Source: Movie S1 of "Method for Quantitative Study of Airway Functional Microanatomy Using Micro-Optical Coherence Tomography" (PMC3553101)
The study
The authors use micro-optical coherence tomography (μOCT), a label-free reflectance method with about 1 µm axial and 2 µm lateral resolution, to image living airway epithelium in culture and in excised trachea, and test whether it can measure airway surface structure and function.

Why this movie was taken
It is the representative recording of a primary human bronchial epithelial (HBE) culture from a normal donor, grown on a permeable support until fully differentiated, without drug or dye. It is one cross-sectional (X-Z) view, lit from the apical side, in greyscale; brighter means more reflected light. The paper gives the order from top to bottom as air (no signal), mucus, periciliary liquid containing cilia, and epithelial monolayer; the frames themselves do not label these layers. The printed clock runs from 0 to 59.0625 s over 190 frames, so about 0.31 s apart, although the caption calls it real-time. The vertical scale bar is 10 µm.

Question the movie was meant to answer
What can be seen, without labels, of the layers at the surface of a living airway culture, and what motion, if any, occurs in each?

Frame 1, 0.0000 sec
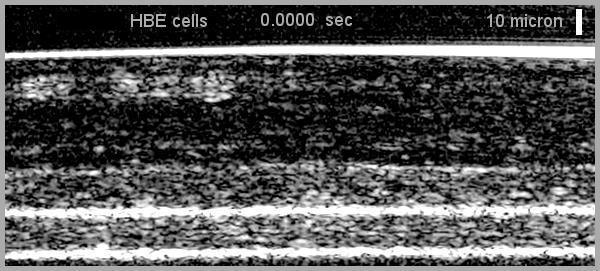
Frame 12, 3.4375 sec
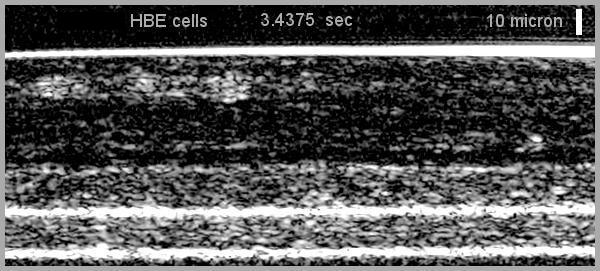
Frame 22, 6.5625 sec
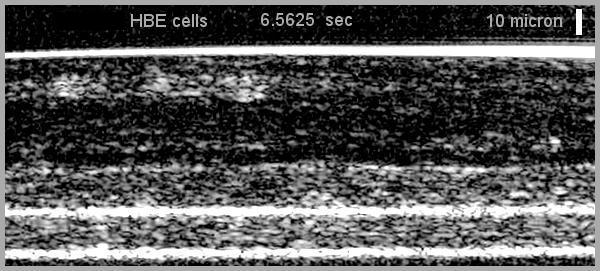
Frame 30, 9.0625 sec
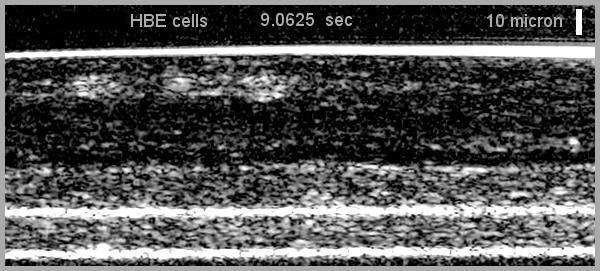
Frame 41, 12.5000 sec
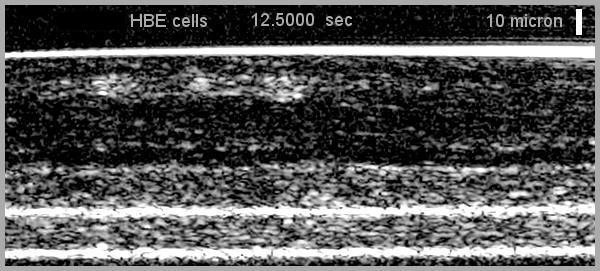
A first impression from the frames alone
The carried mucus sways at a ciliary-like rhythm, and the sway is larger nearer the cilia. Seen (earlier tracking, after allowing for long steps): the mucus advances about 0.58 µm per image, and its steps swell and shrink about every 5.3 images. The sway is about 0.05 µm in the upper mucus and 0.1 µm near ciliary-tip height, and it is absent from the epithelium. This period lies within the 4.2 to 6.2 image range of the ciliary flashes. Inference: individual strokes are transmitted into the mucus and fade with height, so the movie may contain a label-free readout of cilia–mucus coupling, and possibly of mucus mechanics. The background does not mention it. The displacements are well below the lateral resolution, so they depend on correlation of many speckles.

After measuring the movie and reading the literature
Mucus sways slightly as cilia carry it
In one recording, the mucus sheet carried over airway cells also swayed back and forth by about a twentieth of a micrometre at a rate within the range of ciliary beating, but the sway could not be tied to the strokes of the cilia visible in the image.

What drives the sway is untested: the cilia were not slowed, the frame times are unverified, and the one available test, coupling to visible cilia, came out against it.

The mucus moves like a conveyor belt: heights above the tips share one mean speed, about 1.5 pixels per frame, while the cells below stay still. On that drift rides a small back-and-forth motion with a period of 5.35 frames, found in 9 of 9 mucus bands of this one movie, about 0.05 µm in the upper mucus and nearly absent from the epithelium.

It has a dangerous lookalike: mucus crosses one 8-pixel codec block in almost the same number of frames. A compressed, steadily drifting synthetic texture gave at most about a fifth of the signal. The slowing of the sway separates the two only weakly, since thirds and quarters of the movie disagree. I accept real motion, though irregular frame timing remains a rival.

The clock is probably ten times slow, since sister movies step by 0.03125 s. The sway would then be near 6 Hz and transport near 18 µm/s, plausible for this culture. This is inference.

The increase towards the cilia is mostly insecure. Measured gain rises from 0.8 to 2.2, but a uniform sway planted in real texture gave apparent gains of 1.2-1.7, more than was measured at rows 112-130. Only the lowest band, touching the cilia, clearly exceeds the bias.

Transmission of individual visible strokes is not shown. Of 11 ciliary-layer regions, 0 were locked to the global sway. A whole-row scan found nothing (p=0.55), though it would miss weak coupling. Local hints exist, 2 of 14 windows, but near-tuft hits in mucus are no more frequent than in the epithelium control.

The sway has similar phase in 24 of 24 windows, but it dominates in 16 of 16 windows in the middle 150 µm and in only 1 of 8 at the ends. The simplest reading, inferred, is a pooled response to many cells, many out of plane. No mucus mechanics can be read from it.

No other movie replicates it (0 of 4 opened); the one that could be tracked is limited by sampling.

The source paper already says tips lift nearby mucus in this movie; Figs 2, 7 and 8 do not plot it. Reflection microscopy shows ciliary-frequency mucus surface motion (PMC13672628). This is a new case of a known kind.

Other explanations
(a) Irregular frame timing, which would modulate only moving material, nearly in phase everywhere. It predicts equal gain at all heights; the excess at rows 140-148 and falling coherence with distance argue against it, but that band touches the cilia, window noise also lowers coherence, and frame times cannot be checked. About 17%. (b) Individual visible strokes each passed to the mucus above, as the first reader inferred: 0 of 11 regions locked to the global sway, a few local hints. About 10%. (c) Codec-block beating: frequency nearly equals step/8, but simulated amplitude is at least five times too small in every simulated band. About 5%. (d) Stationary flicker biasing the tracker: sway is clear at rows 62-102, far above the tips, and at x 296-392. As main cause about 5%; as a contributor to the height gradient about 60%. (e) Culture or scanner vibration: layers below show almost none. About 3%.

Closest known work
Nearest opened: PMC13672628 (passages), high-speed reflection microscopy of nasal air-liquid cultures: cilia modulate the mucus surface, surface CBF agrees with transmission CBF in 12 inserts from 12 donors, strong coordination over about one wavelength. Same: label-free mucus motion at beat frequency. Differs: surface slope seen en face, with a shown match to cilia. Left as new here: horizontal sway inside the mucus, seen in section, common to about 150 µm; driver not shown. PMC3553101 (source, opened): lifting by tips. PMC11444503 (opened, passages): µOCT CBF and metachrony from cilia; no mucus sway in the passages returned. PMC5510807 (opened, passages): bead speed against height in water above cilia. PMC5510810, PMC5845650, PMC6678682 (listed in a check, not opened): models of ciliary forcing or mucociliary clearance.

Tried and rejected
Codec-block beating. Frame-parity test and 0.5 cycles/frame peaks: ill-conditioned fit, not used; S1 steps do not alternate. Coherence of flashes with sway by block map (no layer above null), tuft components, regression and whole-row scan. Vertical tracking and interface height: no secure coherence with sway; one window touched its null, 0.38 against 0.38. A check stopped with an error after the interface test, and the first S2 surface alignment followed static rows; both were redone. A sixth literature search was refused because calls had run out, so nothing further could be run for this revision.

